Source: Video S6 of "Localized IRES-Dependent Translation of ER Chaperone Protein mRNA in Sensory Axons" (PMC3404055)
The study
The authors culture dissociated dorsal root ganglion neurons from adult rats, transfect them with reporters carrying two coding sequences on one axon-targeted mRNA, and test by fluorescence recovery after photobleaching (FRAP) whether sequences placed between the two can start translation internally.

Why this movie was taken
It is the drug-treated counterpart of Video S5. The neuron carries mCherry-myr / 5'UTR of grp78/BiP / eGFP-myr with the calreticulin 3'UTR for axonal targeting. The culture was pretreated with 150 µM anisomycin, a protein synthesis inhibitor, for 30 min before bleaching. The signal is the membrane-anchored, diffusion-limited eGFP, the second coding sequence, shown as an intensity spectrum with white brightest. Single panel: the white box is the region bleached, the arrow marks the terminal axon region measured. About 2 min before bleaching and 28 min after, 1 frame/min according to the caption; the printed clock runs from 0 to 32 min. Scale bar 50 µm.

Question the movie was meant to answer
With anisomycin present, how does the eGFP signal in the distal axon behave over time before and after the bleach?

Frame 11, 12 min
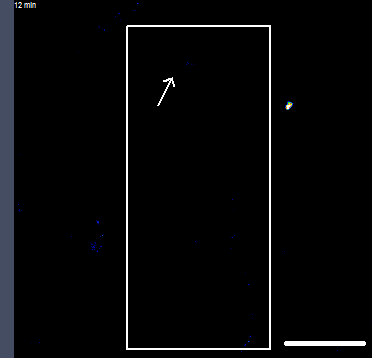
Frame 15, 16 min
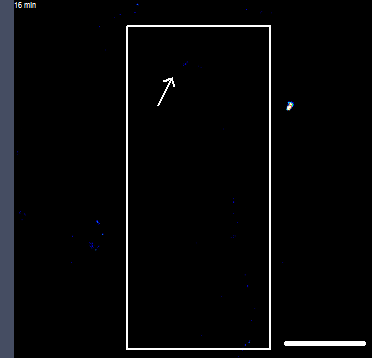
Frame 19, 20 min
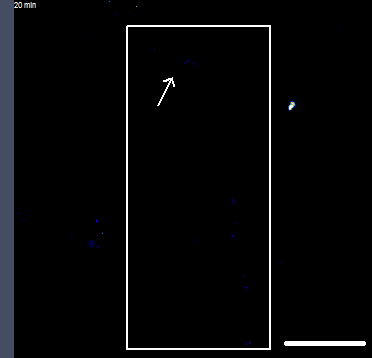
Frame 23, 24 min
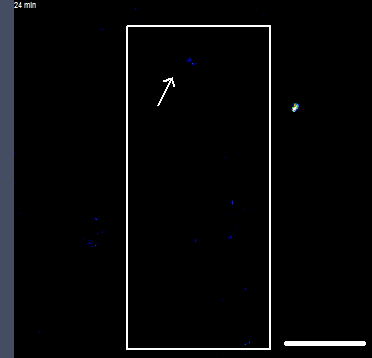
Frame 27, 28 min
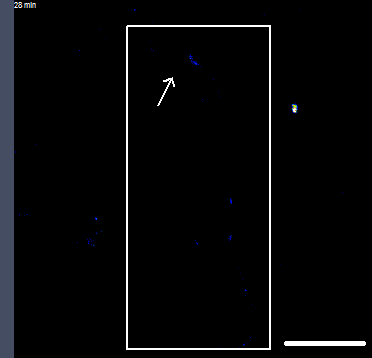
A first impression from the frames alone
A small eGFP pool returns slowly at the terminal swelling despite anisomycin, accelerating late instead of levelling off early. Seen: the swelling is dark at 4 min, shows single specks by 5-11 min, a cluster from 12 min, a step near 24 min and a persistent streak to 32 min, at roughly a tenth of its displayed baseline. Known: simple maturation of a pre-made immature pool should rise soonest after the bleach and then slow, and reversible GFP photoswitching is faster than this. Inference: the late rise could be translation escaping the drug, slow delivery of older protein, concentration of dim membrane eGFP into a thicker structure, or local focus. The display threshold can make a steady linear rise look late. The background says only that elongation is inhibited, so the small remainder is unexplained.

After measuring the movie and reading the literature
Small leftover axon recovery despite anisomycin
With protein synthesis blocked, a faint signal creeps back in one bleached axon tip; the paper already plots such a remainder, and this tip's late jump comes as the tip changes shape, in a display that hides dim signal.

Two limits come first. The movie holds display colours, not raw intensity, and there is no membrane marker or z-stack, so cause cannot be tested here.

What is seen: in this one axon the swelling behind the growth cone is dark after the bleach, shows a few pixels by 12 min and brightens sharply at 24-25 min. In decoded units it reaches 2.3% of pre-bleach at 23 min, 6.3% at 25 min and about 9% at 32 min, over an almost empty background. The return is real. 'Accelerating' is not secure: a line plus one step fits best, but only slightly once the searched step position is charged for; the lead is clearer in the 40-px path band.

The step coincides with a turn of the visible patch from 10-25 to 39-51 degrees and a shift of a few micrometres, beyond pixel-sampling error. That favours reshaping or refocusing of the tip, with a display floor hiding earlier dim signal. Three measurements weaken simple contraction: the patch does not widen, the visible growth cone loses far less than the swelling gains, and debris dims as the swelling brightens, which leaves a focal shift open.

The late step is absent from the tips of both other anisomycin movies (0 of 2). Late upward steps do fit single bands of two untreated movies and a mid-axon band of this one, so the shape is not a signature of the drug or of the tip.

Where could the remainder come from? In S2, under anisomycin, a bright reporter particle enters the bleached box, and in S4 the proximal band refills to about 42% while the tip stays dark. Pre-made reporter is delivered there. It was not seen reaching the S6 tip, so for S6 this is inference. Incomplete block and late maturation remain open; photoswitching is too fast.

The paper already holds the main fact. Figure 5B shows this axon's streak at 20 and 30 min. Figure 5D plots anisomycin and cycloheximide averages rising to about 14-15% and then flattening, against about 41% untreated. The text calls this 'blocked' and does not discuss the remainder. Later uses of the assay that I opened did not discuss it in the passages read.

Conclusion: a known, plotted remainder with a single-axon late step (1 of 3 anisomycin axons) of untested cause. Raw intensity normalised to a membrane dye would decide it. Interest is low.

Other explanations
1. Translation escaping anisomycin: about 20% as main cause; not excluded. For: a late, tip-local rise with no proximal change. Against: anisomycin and cycloheximide leave about equal eGFP in Fig. 5D, though not in Fig. 5C or Fig. 4, where cycloheximide leaves about twice as much, so unequal block is plausible.
2. Maturation of eGFP made before the drug: about 20% as contributor to the average, under 10% for this step. For: Fig. 5D rises, then flattens. Against: a saturating curve fits S6 worst.
3. Focal shift at the tip alone: about 15%, overlapping the best explanation. For: debris and off-axon signal fall as the swelling rises (correlations -0.75 and -0.58), as a tilt or plane change could give. Against: frame-to-frame changes are not opposed (+0.43, +0.20) and the debris itself drifts about 14 px.
4. Global gain change: under 5%; regions move in opposite directions.
5. Display clipping alone: about 10%.
6. GFP photoswitching: under 3%; seconds, against about 8 min of darkness here.
7. Noise: excluded.

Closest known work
Nearest: PMC3404055 itself (opened). Same axon and an inhibitor-resistant remainder plotted; left as new is only one axon's late step, which the flat average does not show.
PMC6105716 (opened, passages): myr-reporter FRAP in DRG axons with anisomycin or cycloheximide, 15 min only; says myristoylation strongly limits diffusion; no late step in the passages read.
PMC8362682 (opened, passages): same assay, 100 µM anisomycin, 15 min; remainder not discussed in the passages read.
PMC13440112 (opened, passages): myrDendra FRAP in hippocampal growth cones at 20 and 40 min; anisomycin inhibits recovery, read as excluding transport.
PMC4169462 (opened, one passage): GFP photoswitching on a scale of seconds.
PMC5291088 (opened, no match).

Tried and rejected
Noise (empty areas dark), global gain (regions move oppositely), clipping as sole cause (poorer fit), simple saturating maturation (worst fit), an orderly wave from the proximal edge of S6 (not seen), repetition of the terminal step in S2 and S4 (0 of 2). My earlier statement that global focus was excluded is withdrawn: the falling debris signal leaves a focal shift possible. The untreated S3 is no clean positive control: its terminal band falls to about 2%, perhaps because the tip grew out of the fixed path (inferred). Searches aimed at transport or maturation in this assay gave nothing closer.

